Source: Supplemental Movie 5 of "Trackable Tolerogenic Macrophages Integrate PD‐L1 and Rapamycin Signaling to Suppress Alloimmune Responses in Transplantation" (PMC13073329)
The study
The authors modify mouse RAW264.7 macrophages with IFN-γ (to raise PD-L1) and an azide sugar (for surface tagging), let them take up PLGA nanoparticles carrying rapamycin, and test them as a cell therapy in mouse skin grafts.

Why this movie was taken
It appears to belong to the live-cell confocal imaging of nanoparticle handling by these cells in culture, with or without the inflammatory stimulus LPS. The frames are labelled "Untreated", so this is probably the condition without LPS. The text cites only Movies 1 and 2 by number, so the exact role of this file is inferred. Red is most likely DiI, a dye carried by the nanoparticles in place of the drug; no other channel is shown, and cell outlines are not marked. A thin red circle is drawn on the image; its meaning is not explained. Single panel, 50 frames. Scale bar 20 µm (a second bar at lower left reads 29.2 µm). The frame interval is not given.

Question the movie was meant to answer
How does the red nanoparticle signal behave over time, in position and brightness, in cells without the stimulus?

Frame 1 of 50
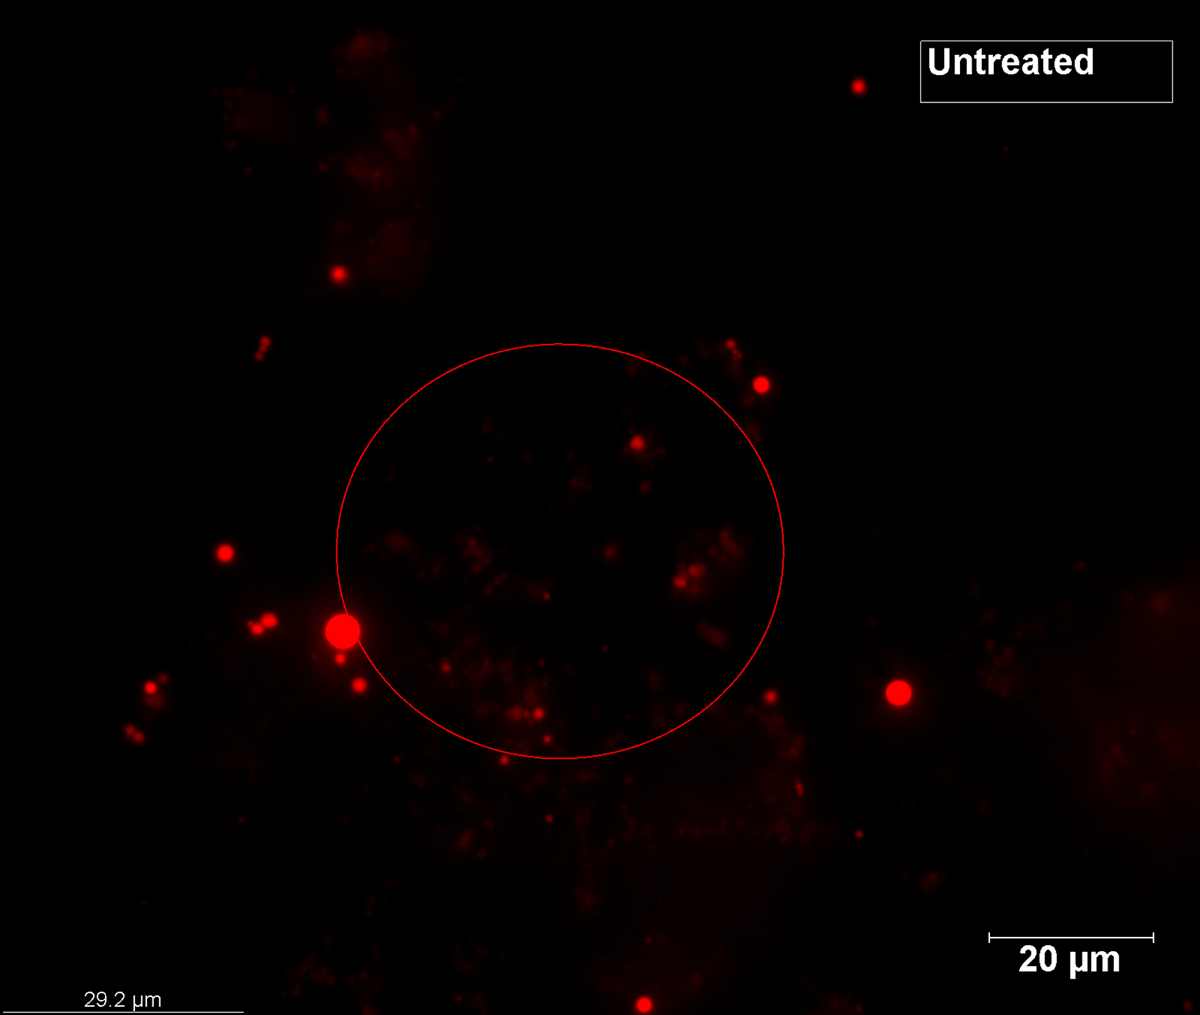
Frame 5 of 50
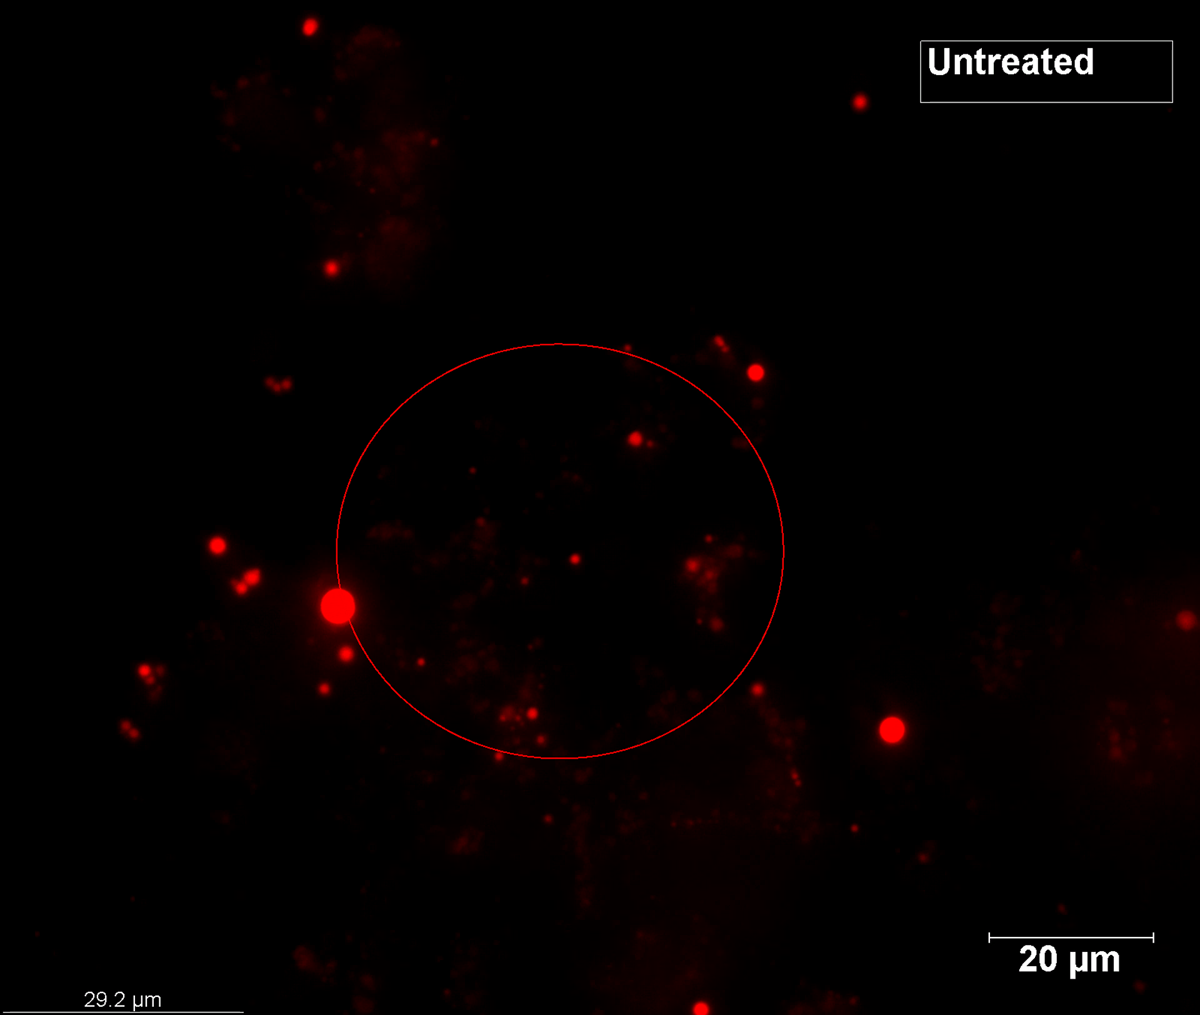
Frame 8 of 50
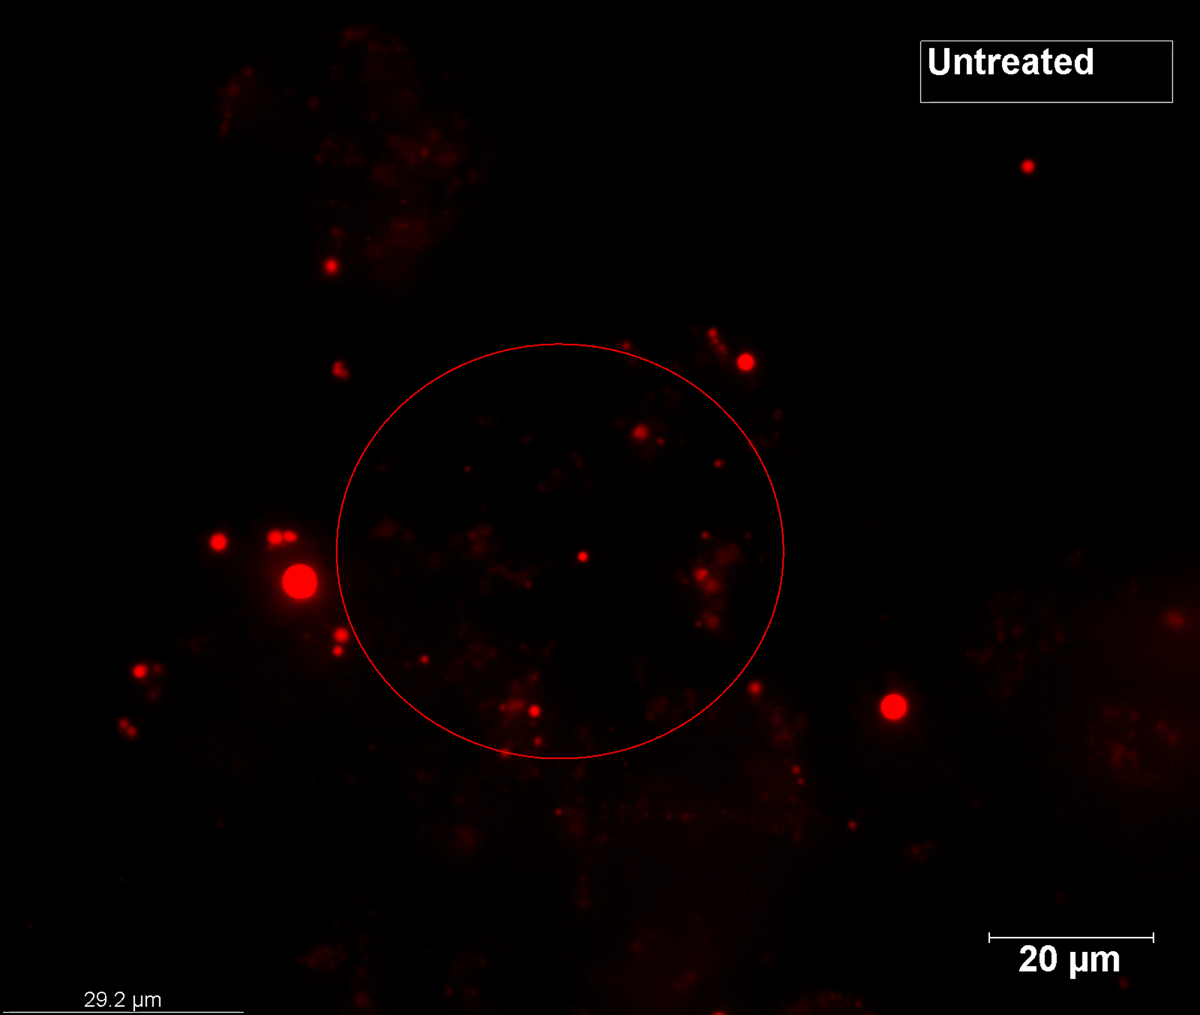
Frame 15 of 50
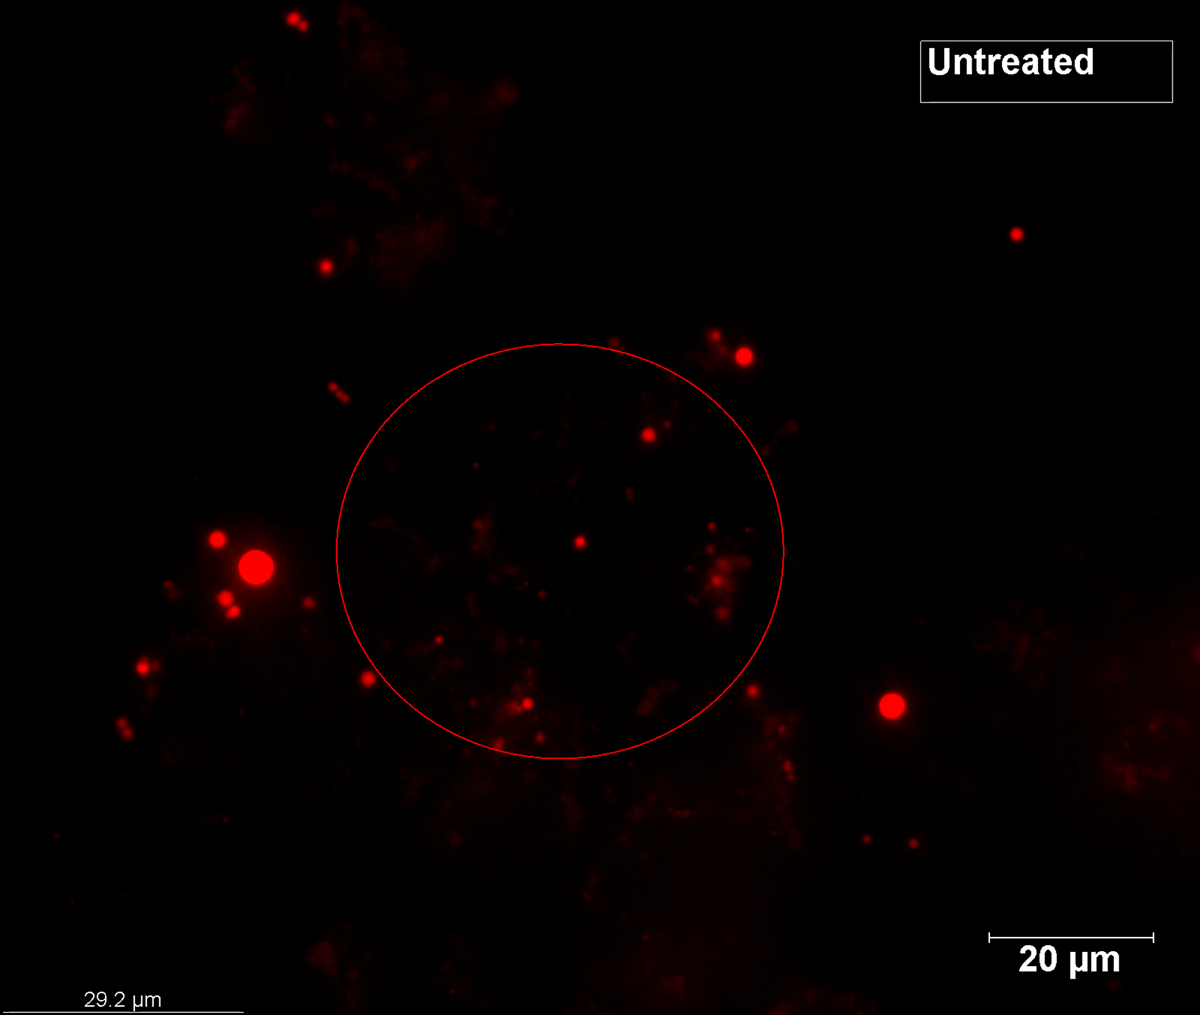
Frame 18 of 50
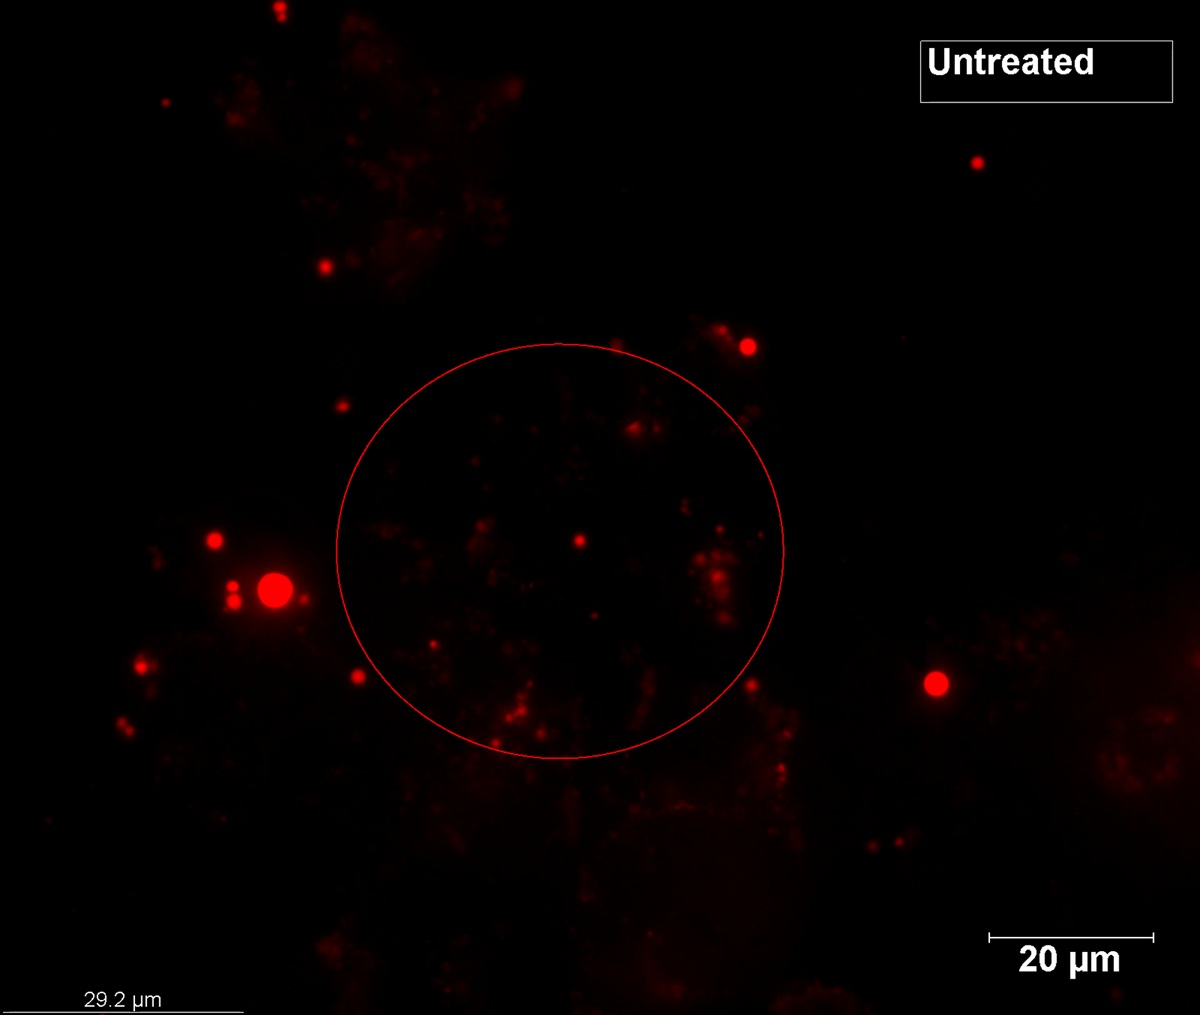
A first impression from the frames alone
A particle parks twice at one site and remains within about 7 µm of it throughout. Seen in frames: it is fixed in frames 8-16, leaves to the elongated cell's concave margin, and returns at frame 28 to within about 0.3 µm of the same spot, where it stays. Even its excursions and its positions before parking stay within roughly 7 µm of the site, a shorter range than the largest sphere covers although a smaller particle should diffuse faster (established knowledge). Inference: an extendable tether or an attractive spot is more likely than two chance landings. Macrophages are known to use thin protrusions to hold particles, but none is visible here.

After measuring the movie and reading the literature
A microsphere sticks twice at one spot
In one event, a dye-filled sphere about 3 µm wide sat still in a gap between macrophages, moved away, and later stopped again within about 0.3 µm of the same spot; a sticky point on the dish is the likeliest reason but was not tested.

The observation holds for one sphere. It is about 2.9 µm wide, sits still in frames 8-16, leaves, and from frame 28 to the end sits still 0.25 µm from its first position. Drift correction gives roughly 0.1-0.3 µm, although one reference disagrees by up to about 0.4 µm. Its farthest excursion is 6.35 µm. Other particles keep moving and the bright-field movie shows the same event, so it is not a focus, stage or splicing artefact.

The cause is not shown. The tests that would decide it, a cell-free dish, a membrane label and faster imaging, do not exist in these files. The first reader proposed a tether or an attractive spot from red signal alone. Bright field shows a gap surrounded by an elongated cell, a neighbour's process and a rounded cell. These walls can account for a short range, so comparison with the larger sphere on open dish is not evidence for a leash. Against this, displacement does not plateau within five frames, and a weak inward pull cannot be excluded with 16 steps (-0.13 per frame, 95% -0.28 to +0.04).

An internal bright spot reports the sphere's orientation. It is fixed in each park, at two different positions, and scatters when free. Each park is thus a firm contact, and the sphere did not reseat in the same pose. A sticky point on the dish fits best, at about 60%. Landing there by chance has p about 0.7%, calculated after the event was chosen. Nothing is visible at the empty site, a weak test.

A neighbour's process ruffles nearby through frames 11-18, and in frame 17 a thin process ends at the rim of the sphere, which had already moved 2.7 µm. Activity beside the site peaks in frames 15-17, but comparable ruffling at other times caused no release, and in the nearest opened paper filopodial contact alone never displaced stuck bacteria. Cellular release is therefore only a possibility, at 8%.

There was no repeat. Of 15 moving tracks in this field, one other, inside the cell mass, made a stop; of 13 in the LPS field none did. The paper's searched text and Figures 1-3 do not mention it. Figure S12, closest to this experiment, could not be opened. What remains is a single, probably physical event: ordinary adhesion in a confined space.

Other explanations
1. Two chance landings on generally sticky glass, about 15%. For: needs nothing else. Against: p about 0.7% for a uniform landing within 0.3 µm (1.9% within 0.5 µm) in the 40.5 µm2 visited area, chosen after the event was seen; stops are rare.
2. Extendable tether to the dish, about 15%. For: the return; a weak inward pull is not excluded by 16 steps. Against: locked rotation at two orientations; no thread toward the site seen by eye in frames 18-27. The ridge scan gave no excess toward the site, but cell edges dominate it, so it is uninformative. A slack or unresolved thread would fit.
3. A macrophage protrusion holding or placing it, about 8%. For: in frame 17 a thin process ends at the sphere's rim. Against: after the sphere had left; absent in frame 18; none seen at the return (frames 27-28).
4. Stage, focus or splice artefact, under 2%: other particles move during the parks and both channels agree.

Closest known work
Nearest opened: PMC3791455 (passages), macrophages lift surface-bound E. coli by filopodium-lamellipodium hook and shovel. Same: protrusion reaches an object stuck to a dish. Differs: specific fimbrial bonds and engulfment; filopodium contact alone never displaced bacteria there, which speaks against filopodial release here.
PMC5491521 (passages), bacteria on glass by multiple tethers: same confined surface-bound particle; differs in nanometre amplitudes and no departure and return.
PMC3458086 (passages), non-specific binding of probes to culture glass: same ordinary sticking; molecules, not spheres.
PMC6750930 and PMC5938291: abstract openings only, macrophage membrane left on the substrate; macrophages capturing particles.
Left as new: only the single return of one sphere to one spot.

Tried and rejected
Restoring drift: not distinguishable from a confined walk. Thread by ridge scan: insensitive. Residue at the site: none seen, weak test. Confinement by MSD plateau: no plateau within 5 lags. Release timed by neighbour ruffling: image change beside the site at frame 17 ranks 2 of 49, and the three frames ending at 17 rank 1 of 47, but the window was chosen after viewing, the moving sphere's halo contributes, frame 15 ranks higher with the sphere still parked, and change of 11-12 at frames 13, 29, 42, 49 and 50 came with no release. My earlier tracks at fixed points on the drawn ring were treated as overlay. Literature searches found no free colloid returning to one site.

